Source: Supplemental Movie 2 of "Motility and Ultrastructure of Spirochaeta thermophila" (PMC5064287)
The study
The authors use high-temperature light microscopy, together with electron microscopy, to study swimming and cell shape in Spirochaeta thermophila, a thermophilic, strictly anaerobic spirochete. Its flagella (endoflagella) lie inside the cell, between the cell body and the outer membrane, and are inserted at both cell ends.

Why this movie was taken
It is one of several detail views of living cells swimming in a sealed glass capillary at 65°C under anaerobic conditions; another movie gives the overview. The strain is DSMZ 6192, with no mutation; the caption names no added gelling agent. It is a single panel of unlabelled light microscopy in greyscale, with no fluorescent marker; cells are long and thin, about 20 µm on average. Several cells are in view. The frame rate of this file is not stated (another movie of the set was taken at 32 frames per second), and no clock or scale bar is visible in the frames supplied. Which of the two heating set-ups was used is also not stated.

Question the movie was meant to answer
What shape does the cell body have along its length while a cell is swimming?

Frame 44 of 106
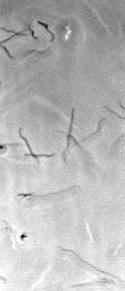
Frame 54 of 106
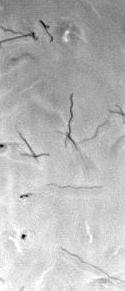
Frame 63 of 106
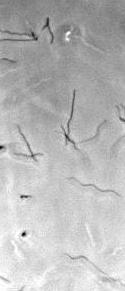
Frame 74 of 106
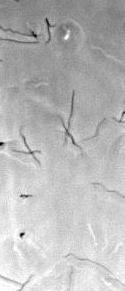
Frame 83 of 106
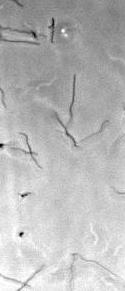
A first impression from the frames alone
The run is interrupted while the tail end lies on a crossing, then resumes at about the old speed and heading: possible snagging between cells. Seen: the upright cell advances fairly steadily until about frame 52. Its tip then gains almost nothing until about frame 76, while its rear end sits on the crossing. At frame 67 the front zigzags and the tip is pulled back with the rear still at the crossing, as if a body held at one end were buckling under its own thrust or shortening by bending. From frame 79 the rear comes free and the cell continues in the same direction, at a speed my rough contact-sheet readings put close to that before the stall. The stall begins as the diagonal cell sharpens at the crossing, so the two bodies may have reached a similar depth. Inference: the motors may have kept working while the tail was snagged on, or stuck to, another cell's outer surface, so the pause need not be a motor-coordination pause as the notes preferred. A spontaneous pause that happened to occur there also fits.

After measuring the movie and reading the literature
Swimming spirochete stops mid-run, then carries on
One heat-loving corkscrew bacterium stopped for about three-quarters of a second while its tail lay over another cell and then swam on the same way; the same cell later stopped about as long with its tail clear of sharply focused cells, so a snag is possible but not shown.

The stall is real, but it is one event in one cell, and the test that would name its cause, whether the cells touched, cannot be made from a single focal plane.

The upright cell swims at 1.8 px per frame, gains almost nothing over frames 53-76, then continues at 1.9 px per frame on nearly the same heading. Its tail stops too, staying within about two pixels from frame 52 to 75 and withdrawing at about frames 76-79. At frame 67 the front zigzags and the tip is drawn back about 5 px toward an unmoved tail. The first reader's description holds, except that the run also has two shorter slowings.

Movie 2 is a crop of the overview, movie 1, whose clock makes the stop about 0.74 s. The overview also shows the cell before and after the crop. There, 2 of the 3 crossing passages I followed were free: one measured at 2.3 px per frame, one read by eye from a kymograph. About 0.9 s after release the cell stopped again for about 28 frames, with its tail away from any in-focus crossing. Heading changes from frame to frame were similar in both stops, 2.0° and 1.9°, although defocus makes the second noisy. Zigzagging is therefore not a specific mark of a held tail. The diagonal cell showed no clear recoil.

Several measurements favour a snag. The diagonal sharpens at the crossing only about six frames before the stop, so earlier free sliding there may have been at another depth. The crossing stop resumed forward, while the second stop reversed. Among 8 slow spells in 25 isolated motile tracks, 4 were seen to both ends and none clearly resumed the same way. That screen also missed this cell's own second stop, so it gives no rate. The second stop lies near a refractile object and over an out-of-focus cell.

I put a spontaneous pause at 55-60% and a snag at about 35%. A precedent exists in Leptospira, which stops translating, keeps rotating, and then steps on or reverses. That S. thermophila does the same is inference; rotation is not resolved here.

The source paper reports shapes, speeds, bending and possible rotation states, not pauses or contacts between swimming cells. What remains new is one timed same-heading stop in this species that coincided with a crossing. Settling the cause needs many crossings compared with isolated runs, with focus information.

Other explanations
1. Snag or brief sticking of the rear on the diagonal cell, motors still running: about 35%. For: rear fixed within about 2 px; the diagonal sharpens at the crossing from about frame 46, so depths may match; front pulled toward a fixed tail at frame 67 (one frame); forward resumption at the old speed; 0 of 4 isolated slow spells clearly resumed forward. Against: similar wobble in the second stop; no clear recoil, though 1 px sensitivity could miss a small one; 2 of 3 crossing passages free. Contact is not shown.
2. Steric or hydrodynamic drag at the crossing: under 5%. The cell passed other crossings freely.
3. Artefact (frozen frames, drift, tracking error): about 1%. Successive frames always differ (5.3-6.2 grey levels); other cells keep moving in the stall; both ends were measured. Whole-frame shift estimates scatter up to 4.3 px; moving cells contaminate them, and this is small beside the roughly 44 px of travel the stall cost.
4. Motion out of the focal plane: under 5%. Projected length is constant and the front stays dark.

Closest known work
Nearest, opened: PMC7225975, a review of spirochete motility. In Leptospira a change to a symmetric shape stops translation while the cell keeps rotating; it then resumes the same way ('stepping') or reverses. Same: a brief stop with the front still moving, and both outcomes, seen in one cell here. Different: Leptospira, judged by hook and spiral ends; here S. thermophila at 65°C, end shapes and rotation not resolved. Left as new: one timed example of a same-heading stop in this species, and its coincidence with a crossing.
Opened: PMC7434897. Leptospira with one end in agar reverse more often; cells pull on a trapped bead until stalled. Different: gel or optical trap rather than another cell, and not forward resumption.
Abstract only: PMC2237901, Borrelia moving back and forth while tethered to a platelet. Different: host platelet.
Abstract only: PMC7326100, jammed E. coli swarm cells stop and back out. Different: external flagella and reversal.

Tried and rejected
Recoil of the diagonal cell: about 1 px drift against about 0.7 px scatter, inconclusive rather than negative. Extra wobble as a mark of tethering: not specific, as large in the second stop, but that stop is partly out of focus and its end detection is noisy (tip sd 3.2 px, tail sd 2.7 px). Tip tracking jumped near frame 25; both ends were therefore checked. Isolated-track screens: the loose first screen gave track 1 (22 frames, same direction), later dropped because it fails the motile filter, and track 29 (8 frames, same direction); the second gave 8 spells. The screen missed the known second stop, and track 10's pause is beside another cell in the thumbnails, so no rate is claimed. Matching movies 3-5 to movie 1 returned nothing; movie 4's clock falls within movie 1's period.

